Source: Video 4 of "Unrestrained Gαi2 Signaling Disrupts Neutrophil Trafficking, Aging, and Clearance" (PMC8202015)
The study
The authors compare wild-type (WT) mouse neutrophils with neutrophils carrying Gαi2 G184S, a mutation that stops RGS proteins from binding the G-protein subunit Gαi2, and test how this affects neutrophil behaviour in living tissue.

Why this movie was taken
It is a higher-magnification view of the WT condition only. Anaesthetised mice reconstituted with WT bone marrow received IL-1β (intrascrotal, to inflame the cremaster muscle) and AMD3100 (intraperitoneal, a CXCR4 antagonist, to release neutrophils into the blood). Confocal intravital imaging; neutrophils are labelled with anti-Gr-1 (cyan) and venule endothelium with anti-CD31 (blue). Two separate recordings are shown side by side; the left one is viewed from the luminal side. The coloured lines are probably cell tracks, but the available text does not explain them. Z-stacks were routinely taken every 20-40 s. Printed clocks run from 0 to about 18.5 min (left) and 17.5 min (right). Scale bars 10 µm.

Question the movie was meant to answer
How do individual WT neutrophils behave at the wall of an inflamed venule, and how do their shape and position change over time?

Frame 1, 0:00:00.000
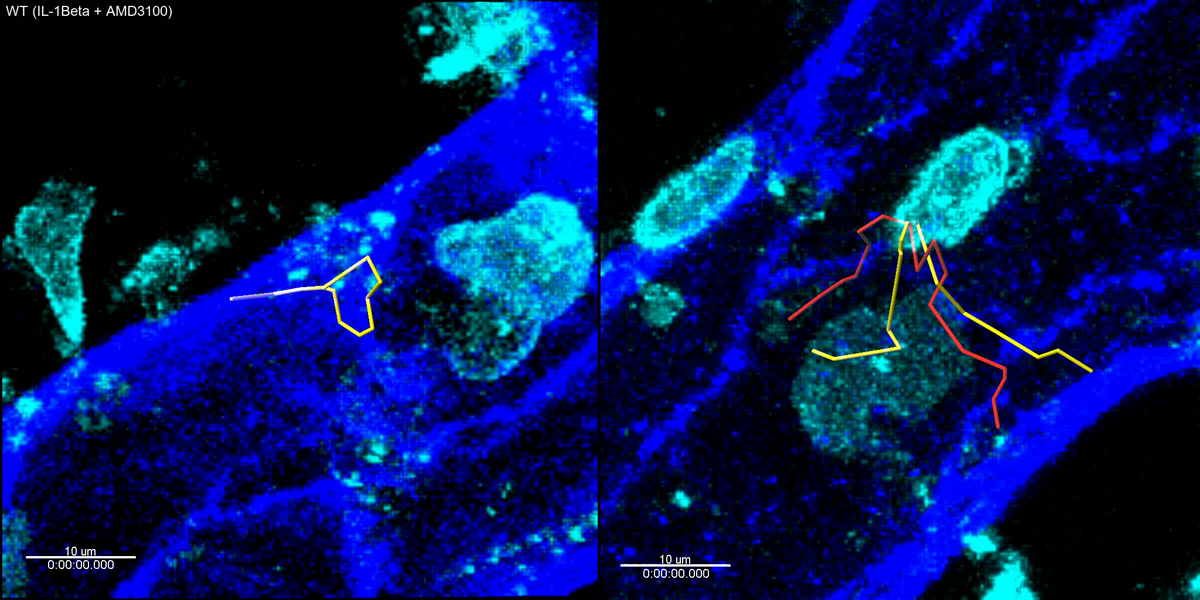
An inflamed cremaster venule is holding neutrophils at its wall, the stage at which they choose between crawling, crossing and returning to the blood. IL-1β activates the endothelium, which in other work displays selectins, ICAM-1 and chemokines; neutrophils roll, arrest through β2 integrins, polarise, crawl and squeeze out, mostly at endothelial junctions. Chemokine receptors drive this through Gαi2, and RGS proteins normally shorten that signal. These WT cells keep that brake, so they set the baseline for the G184S mutant, while AMD3100 adds circulating neutrophils by blocking CXCR4 retention in marrow.

Anti-CD31 marks the endothelium as dense bands at the vessel margins and a thinner net of cell-cell junctions between them. Anti-Gr-1 outlines the neutrophils, which are already in different states. On the left, a broad, lobed cell about 15 µm across lies within the venule outline, probably adherent and spread, while a tapered cell outside points its narrow end at the wall, so it may have recently exited. On the right, two compact oval cells lie at the margin and near junctions, beside a dimmer, flatter-looking cell about 16 µm wide. A still frame cannot show migration, and the tracks are already drawn, so they do not reveal past movement.

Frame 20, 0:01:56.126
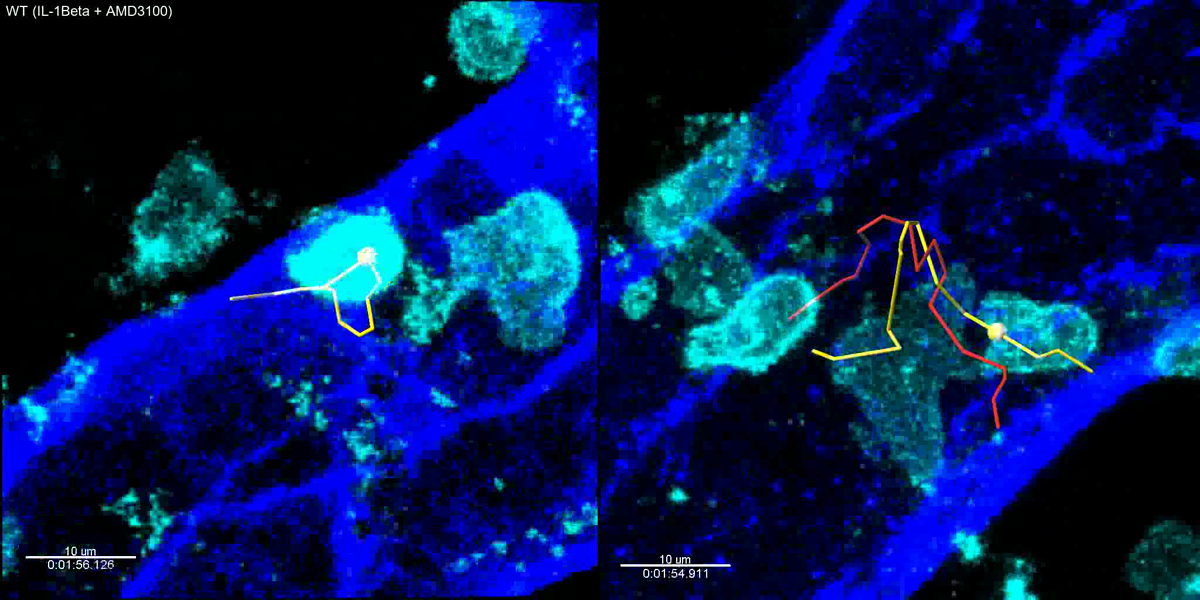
The neutrophils are now crawling and reshaping along the endothelium, while others touch it only briefly. In the right recording, the oval cell near the junctions probably turns and travels about 20 µm to the opposite side of the dim cell within 80 s, then slows; that is fast crawling, though gaps between stacks leave its identity uncertain. A tapered cell appears at the far wall and its marked front moves about 9 µm inward. The dim, flat cell draws out an extension toward that wall, probably by actin-driven protrusion against integrin adhesion.

On the left, a bright neutrophil abruptly arrives at the margin and stays, shifting a few micrometres, whereas several rounded cells show in one stack only, as expected of rolling or weakly tethered cells released by flow. The lobed cell remodels in place. Outside the vessel, the tapered cell fades out of the imaged depth by 1:31, and a dimmer neutrophil emerges farther along the wall, behind a Gr-1-positive patch present from the start, so this is probably a different cell. Markers riding on cells support reading the lines as tracks; the right-hand ones meet near a junction, perhaps a favoured site, but no crossing is visible yet.

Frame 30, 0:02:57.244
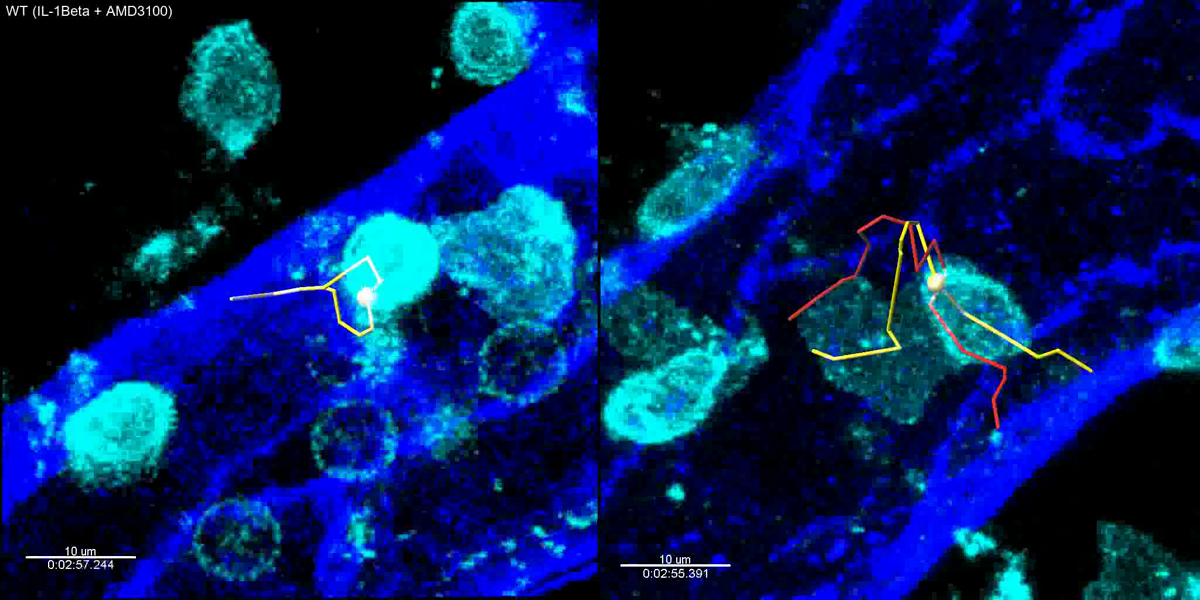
Neutrophils at several stages are now moving by repeated extension and retraction. On the left, the cell outside the venule migrates about 12 µm farther from the wall in a minute, first drawing out a long tail, then rounding up. Probably its rear stayed adherent until actomyosin contraction pulled it free. The Gr-1-positive fragments it moves away from were already there before it appeared, so they are not clearly its own shed membrane, and where it left the vessel was not seen.

The tracked bright cell rounds up and shifts only about 4 µm, so it is held at the wall but hardly crawling. A second bright cell appears at the margin, and three faint, round cells about 8 µm wide appear in one stack, probably newly captured or loosely tethered.

On the right, the tracked cell crawls roughly 5 µm inward and broadens beside the dim cell, which withdraws its extension from the far wall; that protrusion was exploratory, not a committed exit. Another neutrophil, if the same cell, advances about 10 µm with a narrow trailing end, probably its uropod.

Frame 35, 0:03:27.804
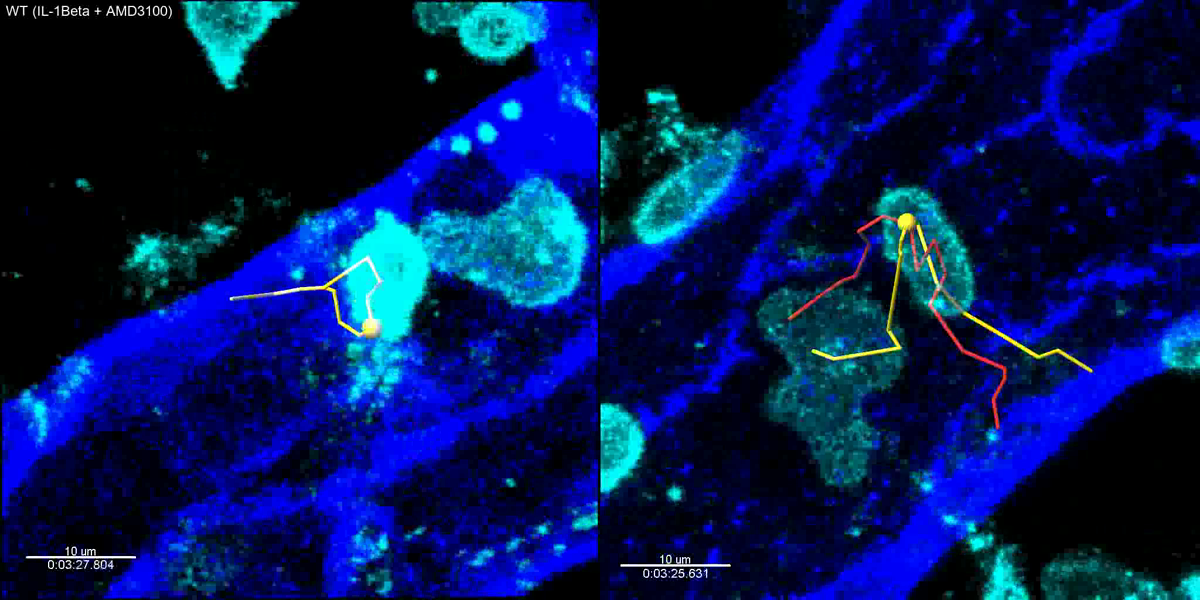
The crawling neutrophils now lengthen and change direction, while the loosely held ones leave. On the right, the tracked cell moves about 6 µm to where the tracks meet, then narrows into a front-to-rear elongated crawler about 12 µm long. CD31 junctions nearby show no clear gap, so this is surface migration, not demonstrated crossing. The dim neighbour pushes a lobe about 7 µm toward the far wall between two stacks, so its earlier retraction was one turn in repeated probing. The adjacent bright cell loses its narrow end as it crawls away, which supports reading that end as a uropod.

On the left, the extravascular cell draws out a tail again as it moves about 6 µm farther away; the Gr-1 fragments stay behind. The lobed cell narrows into a neck, and the tracked cell stretches but remains anchored. The three round cells and the second bright marginal cell disappear together within one stack, probably released into flow. Three evenly spaced Gr-1 spots may be one drifting particle caught in successive optical sections.

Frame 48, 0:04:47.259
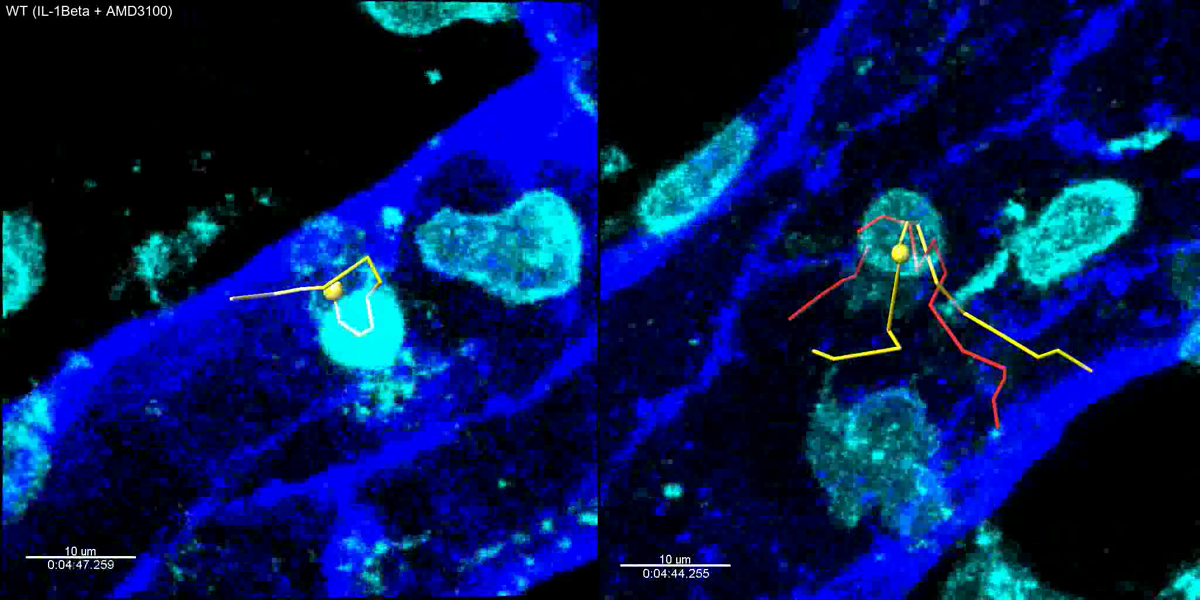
The neutrophils now split between relocating and contracting in place. On the right, the dim cell follows its lobe: its body shifts about 9 µm to the far wall and gathers there, trailing a thin strand, so this probe became actual crawling. The tracked crawler stops where the lines meet and shortens to a rounded profile about 7 µm wide with a dimmer portion beside it. It may be starting to pass a junction, but pausing and rounding up would look the same without depth information.

Another bright neutrophil enters, rounds up, then moves about 7 µm and extends a thin Gr-1-positive process some 8 µm long toward that site. Because it lies ahead of the movement, it is probably a leading protrusion or flow-cast membrane tether, rather than a uropod.

On the left, the bright cell moves about 5 µm inward and rounds up, so it is not firmly anchored. Its marker ends at the edge facing the wall, ahead of the rest of the body. The evenly spaced Gr-1 spots vanish, as expected of a drifting particle.

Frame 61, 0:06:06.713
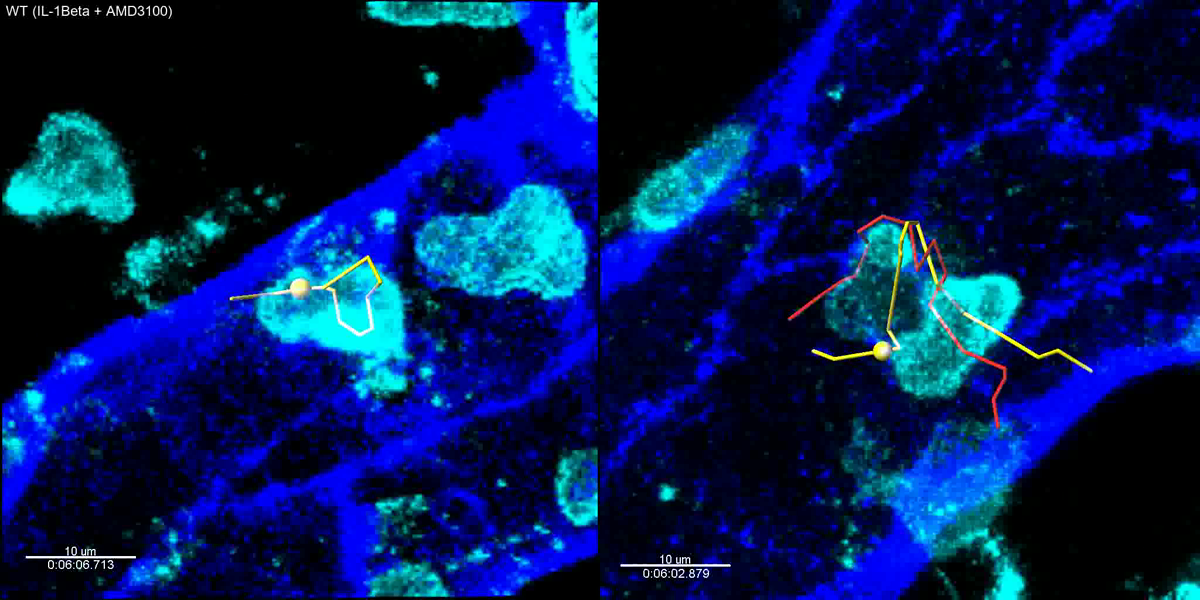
In the right recording, the neutrophil where the lines meet is now probably crossing the endothelium. Its bright, rounded part shrinks from about 7 to 4 µm while the dim lobe beside it grows into a second body about 8 µm wide. That hourglass transfer is what diapedesis looks like: actin pushes the front beneath the endothelium and the rear squeezes after it. The marker follows the dim lobe, which fits a leading part under the cell layer, though flattening without depth information could look similar. The brighter neighbour loses its thin process, crawls about 14 µm the way it pointed, then bends into lobes, so that process led. The dim cell at the far wall slides onto the CD31 band until the two signals coincide, and a little Gr-1 shows on its tissue side, with faint Gr-1 left behind. It is probably moving through or just beneath the endothelium there.

On the left, the bright cell spreads from 8 to about 13 µm, its new lobe reaching under the marker, so the track follows its advancing part. Outside the venule, a neutrophil enters from the edge of the field and shortens into a compact, triangular form; the earlier migrant left by another side, so it is probably a new cell.

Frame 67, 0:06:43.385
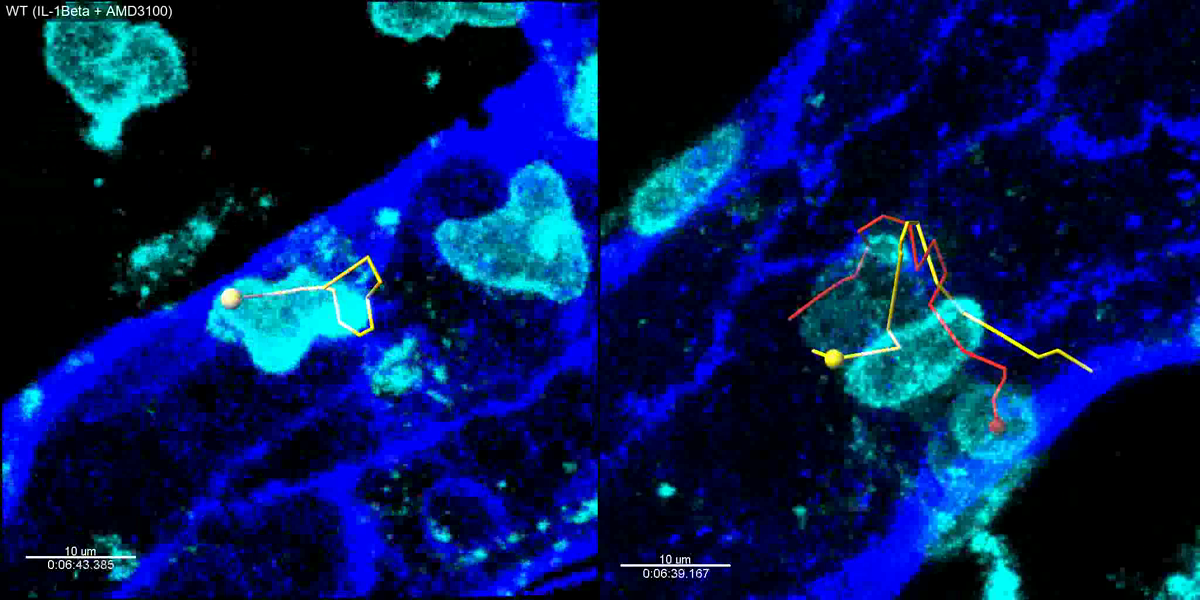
In the right recording, the probable crossing continues: the tracked neutrophil passes more of its volume into the dim body, which widens from about 8 to 10 µm while only a bright cap about 4 µm wide remains near the junction. The marker moves 4-5 µm farther with the dim part. Its growth as the cap dwindles supports diapedesis over simple flattening, though depth is still unseen. The bright neighbour pulls its lobes into a smooth oval.

At the far wall, the dim cell's Gr-1 now runs along the tissue side of the CD31 band, as expected if most of that cell is outside the endothelium. A rounded Gr-1-positive body about 7 µm across appears on the inner side within one stack, and a second track starts on it; a newly arrived cell is more likely than the dim one squeezing back.

On the left, the tracked cell pushes its front about 4 µm along the margin and pulls away from the speckled Gr-1 patch that has trailed it, perhaps shed membrane. The extravascular neutrophil stretches, then moves about 10 µm deeper into tissue with a broad front and narrow bright uropod pointing back toward the vessel, confirming strong polarity.

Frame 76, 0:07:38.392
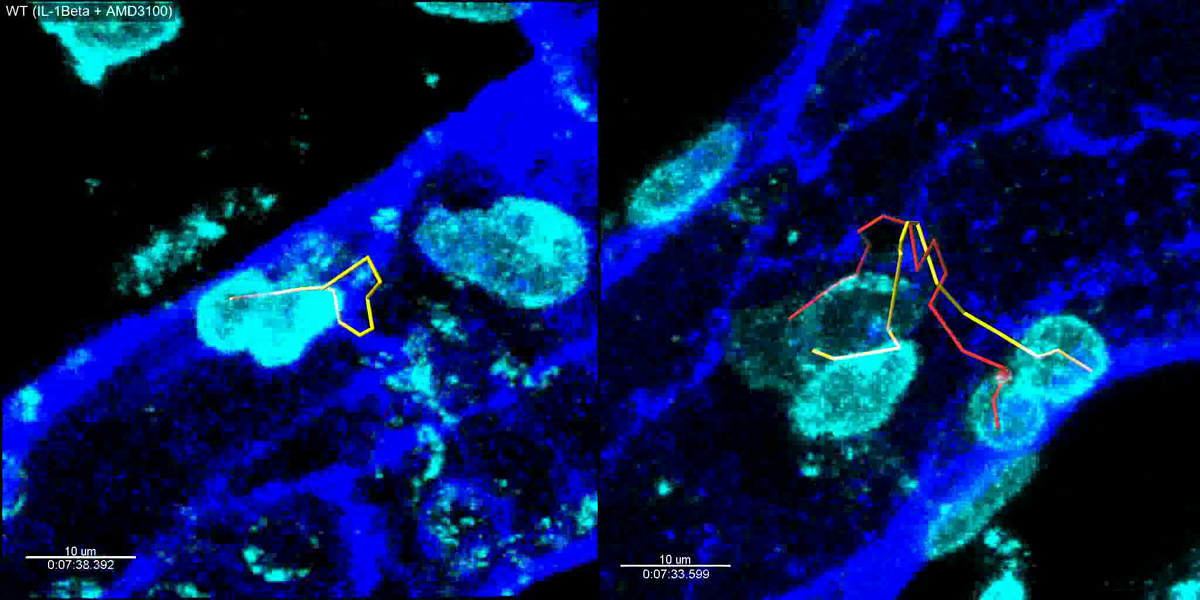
In the right recording, the tracked neutrophil's rear has probably cleared the junction where it began to cross. Its bright cap flattens into an arc along the trailing edge and slides about 4-5 µm with the dim body, leaving the meeting point of the tracks empty. The dim signal now spans about 17 µm because a faint lobe appears at its side; one flattened cell or two overlapping cells could give this. In other work, neutrophils that have just crossed crawl between endothelium and pericytes (PMC6303217), which fits, although depth is unseen. The bright neighbour broadens, then contracts into an oval and shifts about 6 µm, uncovering some of the dim cell, so not all of that widening is growth.

At the far wall, the dim neutrophil lengthens along the outer side of the CD31 band, separate from the round tracked cell inside it, so CD31 now divides one cell in the wall from one still on the blood side. A second round neutrophil settles against the inner one within one stack, perhaps the cell just seen about 12 µm away, making a small cluster.

On the left, the lobed cell draws in its knob and rounds up, the tracked cell remodels with little net movement, and the extravascular neutrophil migrates about 6 µm deeper, rear still toward the vessel.

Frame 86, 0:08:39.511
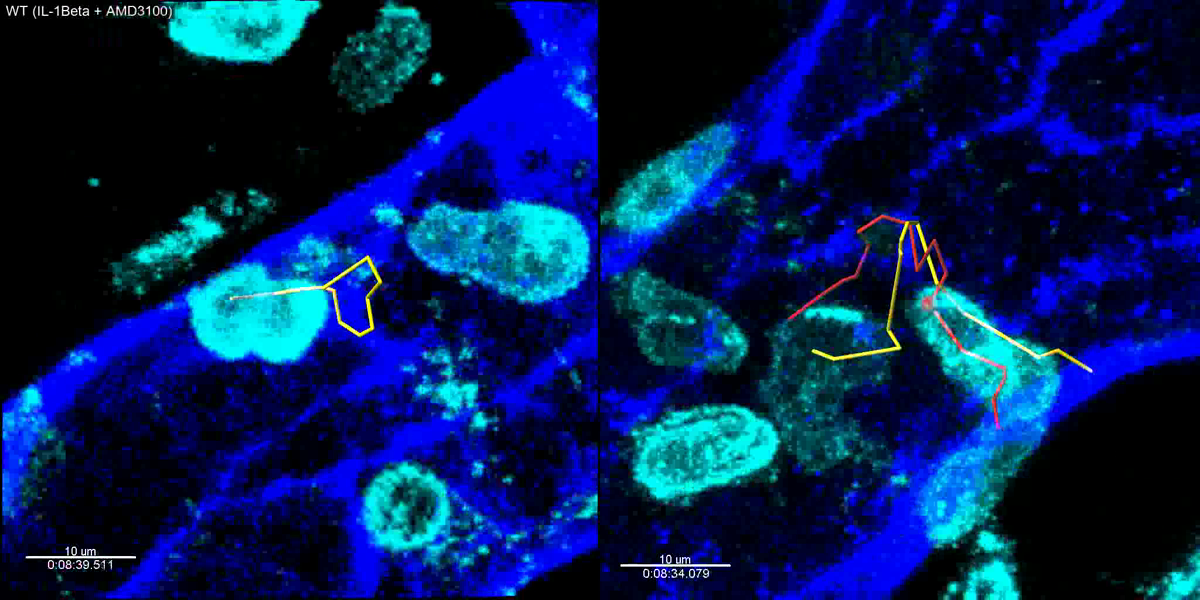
In the right recording, two dim neutrophils separate, so the wide dim body was probably two overlapping cells. A round lobe first moves sideways on a narrowing neck, then detaches as a tapered cell about 12 µm long; CD31 signal crosses its image, compatible with a position beneath the endothelium, though depth is unresolved. The body left behind carries the bright Gr-1 cap, which slides another 4 µm with it, about 8 µm in all from the crossing junction, so the cap behaves as a trailing edge rather than a rear still stuck in that junction. Which body is the tracked cell is uncertain. The bright neighbour crawls about 15 µm away, its Gr-1 surface folded, exposing more of that dim cell.

At the far wall, the two round neutrophils leave their cluster-like shape: one protrudes inward, then an elongated body, perhaps both cells overlapping, follows, and the marker moves about 10 µm toward where the tracks meet. Chemokine-directed crawling could explain this shared route. A thin CD31 line separates them from the dim oval outside, which stays on the tissue side.

On the left, the extravascular neutrophil retracts its tail and turns, moving about 11 µm alongside the vessel. A round, Gr-1-rimmed cell appears within the venule, probably newly captured, while the tracked cell merely compacts.

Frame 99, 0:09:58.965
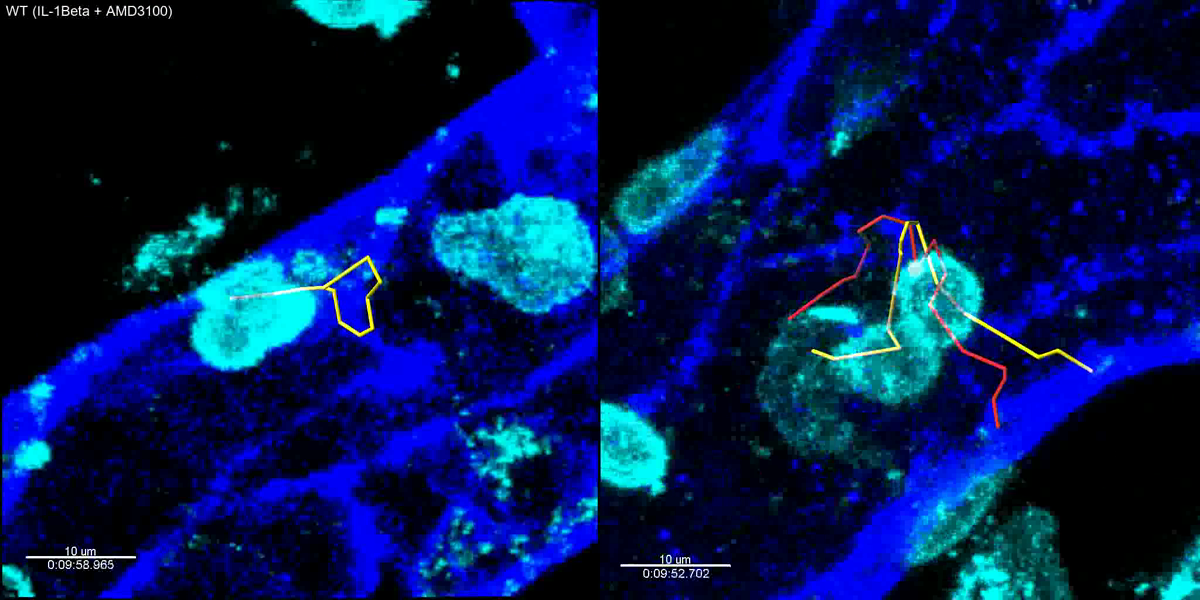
In the right recording, two bright neutrophils in contact, or one strongly bent cell, finish crawling from the far wall to where the tracks meet. The rear releases the wall and shortens first; the marked front then reaches the meeting site and draws back about 3 µm, while the other lobe swings beside the dim, capped cell. A narrow waist now separates the lobes. That could begin another squeeze through the endothelium, but both lobes stay similarly bright, unlike the earlier dim one, so paired crawling on the surface fits better. Following a shared chemokine cue or a predecessor's route is a guess.

The capped cell's Gr-1 cap has stopped sliding and sits beside a small CD31-rich spot, while its dim body bends around it, so that end is probably held by adhesion or caught at another junction. The tapered cell spreads, still under CD31 signal, then leaves the field; the bright neighbour rounds up and also crawls toward its edge.

On the left, the round, rimmed cell vanishes within 25 s, probably returned to flow, so its capture was transient. The tracked and lobed cells only reshape, remaining adherent.

